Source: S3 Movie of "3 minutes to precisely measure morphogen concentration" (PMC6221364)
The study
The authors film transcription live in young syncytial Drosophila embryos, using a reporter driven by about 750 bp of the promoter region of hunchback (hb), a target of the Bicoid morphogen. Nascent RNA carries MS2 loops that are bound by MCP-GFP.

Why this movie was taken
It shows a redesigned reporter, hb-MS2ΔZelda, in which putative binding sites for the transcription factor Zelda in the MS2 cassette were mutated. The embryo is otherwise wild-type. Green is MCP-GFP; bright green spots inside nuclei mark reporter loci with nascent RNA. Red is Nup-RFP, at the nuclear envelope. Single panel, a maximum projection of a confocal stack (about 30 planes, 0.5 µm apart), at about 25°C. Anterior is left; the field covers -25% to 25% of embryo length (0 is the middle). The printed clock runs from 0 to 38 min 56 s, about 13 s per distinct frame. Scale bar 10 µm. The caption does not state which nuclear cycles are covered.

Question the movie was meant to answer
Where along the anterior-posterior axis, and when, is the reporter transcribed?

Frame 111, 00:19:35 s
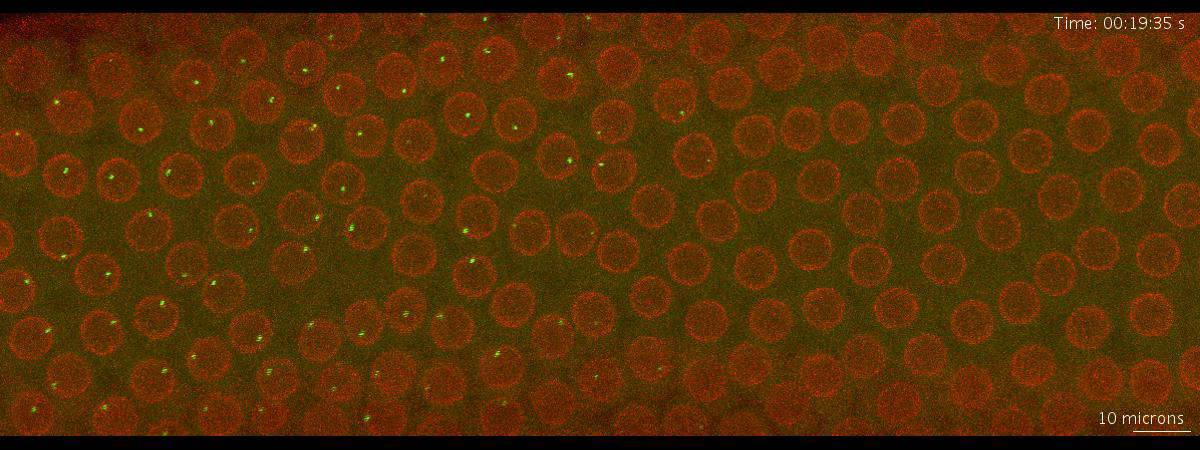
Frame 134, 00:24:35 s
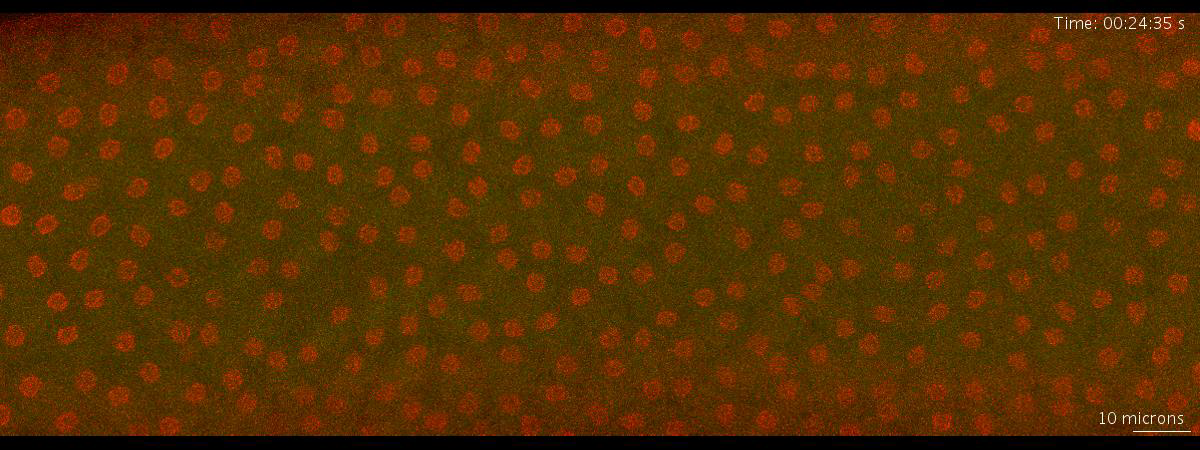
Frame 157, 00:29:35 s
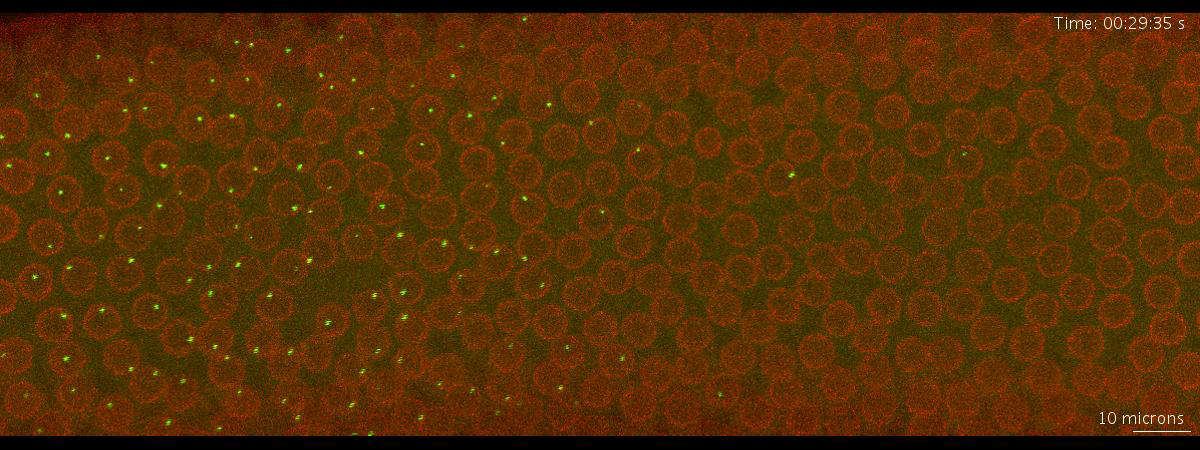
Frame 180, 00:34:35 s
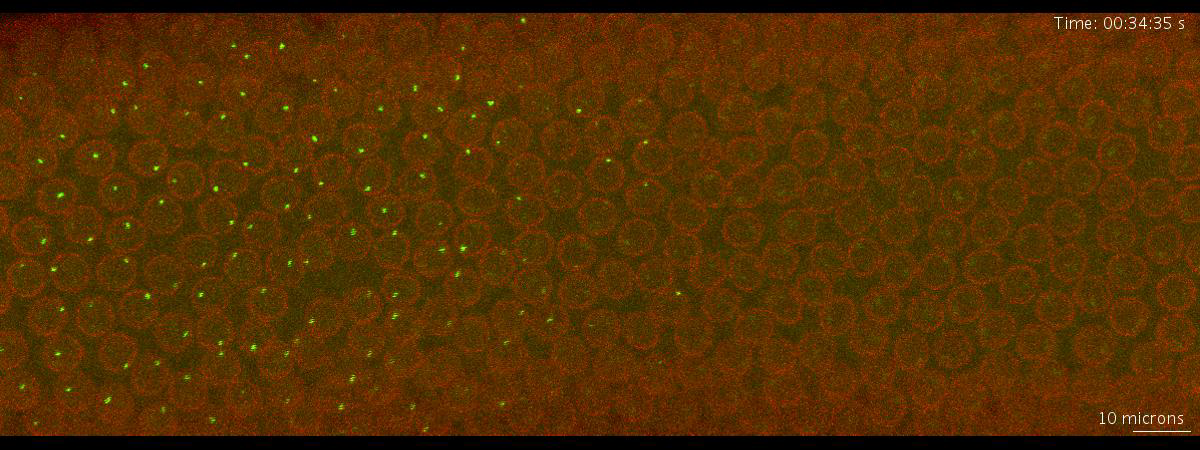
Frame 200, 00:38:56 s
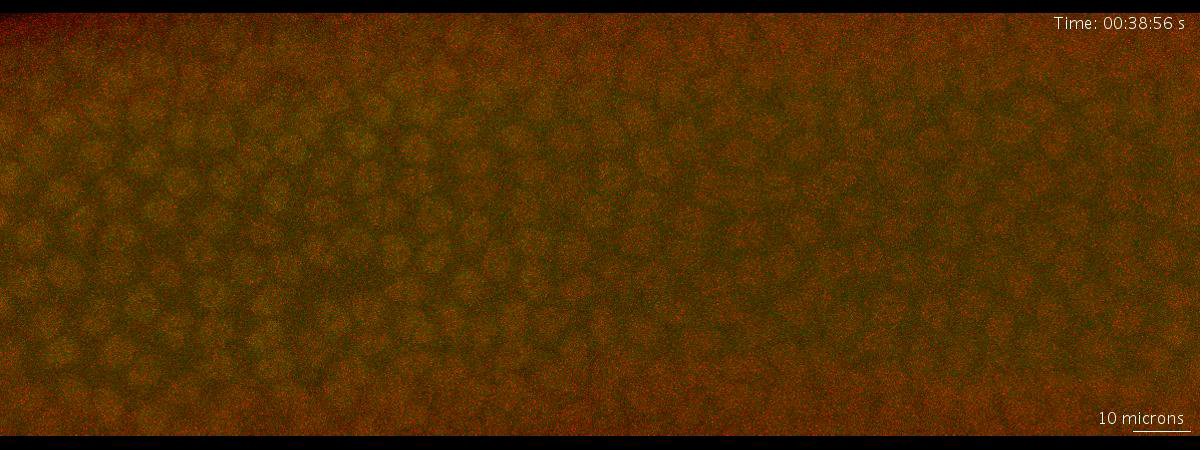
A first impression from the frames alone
A second kind of MCP-GFP accumulation appears late in cycle 13: one broad, weak patch in many posterior nuclei. Seen: many posterior nuclei gain a hazy MCP-GFP patch about 2 µm wide. It is much broader and weaker than a reporter spot, is absent at 31:06, is widespread by 33:17-34:35, and is gone by 36:32 as rims dissolve. Nothing similar is evident in the posterior nuclei of the two earlier interphases. Established: nucleoli and other nuclear bodies assemble at characteristic times in late syncytial cycles and dissolve at mitosis. Inference: MCP-GFP may be collecting in an assembling nuclear body, such as an early nucleolus, through weak RNA binding or its localisation sequence. If so, the movie also reports nuclear-body assembly along the whole axis, and automated spot detection could misread these patches as posterior hb activity. The alternative is diffuse, low-level reporter RNA.

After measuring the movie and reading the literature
Faint late patches: already called MCP aggregates
Late in the thirteenth division cycle about nine in ten counted posterior fly-embryo nuclei gain a faint, wide patch of the green RNA-tag protein; the authors already mention such patches as "MCP aggregates" to be filtered out, and what the patch is remains untested.

What is missing comes first. None of these movies shows MCP-GFP without an MS2 reporter or with a nucleolar marker, so the identity of the patches cannot be tested here. One of three comparison embryos, with the 5'UTR reporter, does not show them.

The patches themselves are real. In the main embryo, posterior nuclei are featureless for the first 7-8 minutes of nuclear cycle 13. A faint, broad focus then appears within about a minute across the posterior field, is widespread by 33:16-34:34, and is lost by 35:53 as the rims dissolve. At four time points 50/55, 43/54, 48/56 and 51/56 nuclei have exactly one; a few have two and 4-5 have none. Aligned stacks are about 1.05 µm wide at half height, against 0.65 µm for reporter spots, and about seven times dimmer; without alignment the contrast is smaller, 1.35 times wider and five times dimmer. The same test finds 0-1 foci in posterior nc12 frames and 1-3 in nc11 frames.

They are not confined to the posterior. Weak foci rise along the axis, and 12-16 of 41-44 anterior nuclei have one apart from the bright reporter spot, against 0/45 earlier. In the other anterior nuclei none was separable, perhaps through masking.

Similar foci form late in cycle 13 in one Zelda-heterozygote and one Zelda germline clone. They return in cycle 14 in the heterozygote; the clone's film stops too early to judge. In the 5'UTR embryo 0-4 peaks were found, although injected patches of amplitude 12 were recovered 197/200 times and of amplitude 8 98/200. That movie is dimmer, so weaker patches could be missed.

My reading, as inference, is that this is mostly not reporter transcription: the timing, width, second anterior site and presence without maternal Zelda all argue against it. A nascent nucleolus is the best single guess, at about 50%, resting on recalled timing that my searches did not verify. Satellite DNA foci, self-aggregated MCP and histone locus bodies remain open.

The authors already knew of the signal. Their Methods say that at the end of nc13 "some MCP aggregates may cause false spot detections: they are less bright and their shape is more spread", and that a higher threshold removes them. The figures opened show filtered spot data. What remains new is a description: counts, timing, distribution, and presence in one embryo without maternal Zelda. The first reader's warning about spot detection is right but already published; the nuclear-body idea is plausible and unproven.

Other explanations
1) Weak posterior reporter transcription, about 8%. For: usually one focus per nucleus; all movies carry MS2; absent with a different reporter (5'UTR). Against: wider, dimmer, near-synchronous start about 8 min into nc13 when the paper's reporter onset is about 150-330 s; a second site in anterior nuclei; present in the one Zelda germline clone although the paper calls posterior MS2 expression Zelda dependent.
2) Satellite or heterochromatin focus, or its transcript, about 17%. For: PMC5963817 shows satellite foci in nc13, re-compacting after late replication. Against: it places the main HP1 accumulation in nc14; no known reason for MCP to bind.
3) MCP-GFP self-aggregation with no host body, about 14%. For: the authors say "aggregates"; absence in one embryo could reflect a lower MCP level. Against: usually one per nucleus, tight timing.
4) Histone locus body, about 10%. For: one or two per nucleus. Against: expected earlier, from nc11 (recalled).
5) Noise, compression or display, under 1%: tracks last minutes and two other embryos show it.

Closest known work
Nearest, opened: PMC6221364, the source itself, reports the same late-nc13, dimmer, more spread MCP signal. Left as new: only the counts, timing, anterior-plus-posterior distribution, separation from the reporter spot, and presence in one Zelda germline clone.
PMC5152799 (opened by word search): same group, Hsp83-MCP-GFP and the Zelda-less reporter; no aggregate or nucleolus passage returned.
PMC8975551 (opened by word search): later hb reporters with MCP-NoNLS-eGFP; none returned.
PMC7982776 (opened by word search): MS2 protocol; no match.
PMC5963817 (opened by word search): satellite foci in nc13-14, a rival structure; no MCP.
PMC6307861, PMC6721831 (opened by word search): nothing relevant returned.
PMC3160328 (not opened): Myc at histone locus bodies.
Recalled leads, not found: Falahati and Wieschaus on nucleolus assembly in fly embryos.

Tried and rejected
A first nucleus count of about 100 included false circles between nuclei and put patches in only about half; replaced by a non-overlapping fit with 54-56 nuclei. No useful Nup-RFP change at the patch: red about 90 at centre, 88-89 around. A posterior-only pattern was rejected. Weak detections are fewer anteriorly (3-8 against 13-18 per frame per 100 px), but masking by bright spots and the filter's negative surround prevent claiming an AP gradient. Patch number per nucleus was not counted in the other movies. Ten searches returned no paper on MCP in fly nucleoli or on nucleolus timing in nc13.

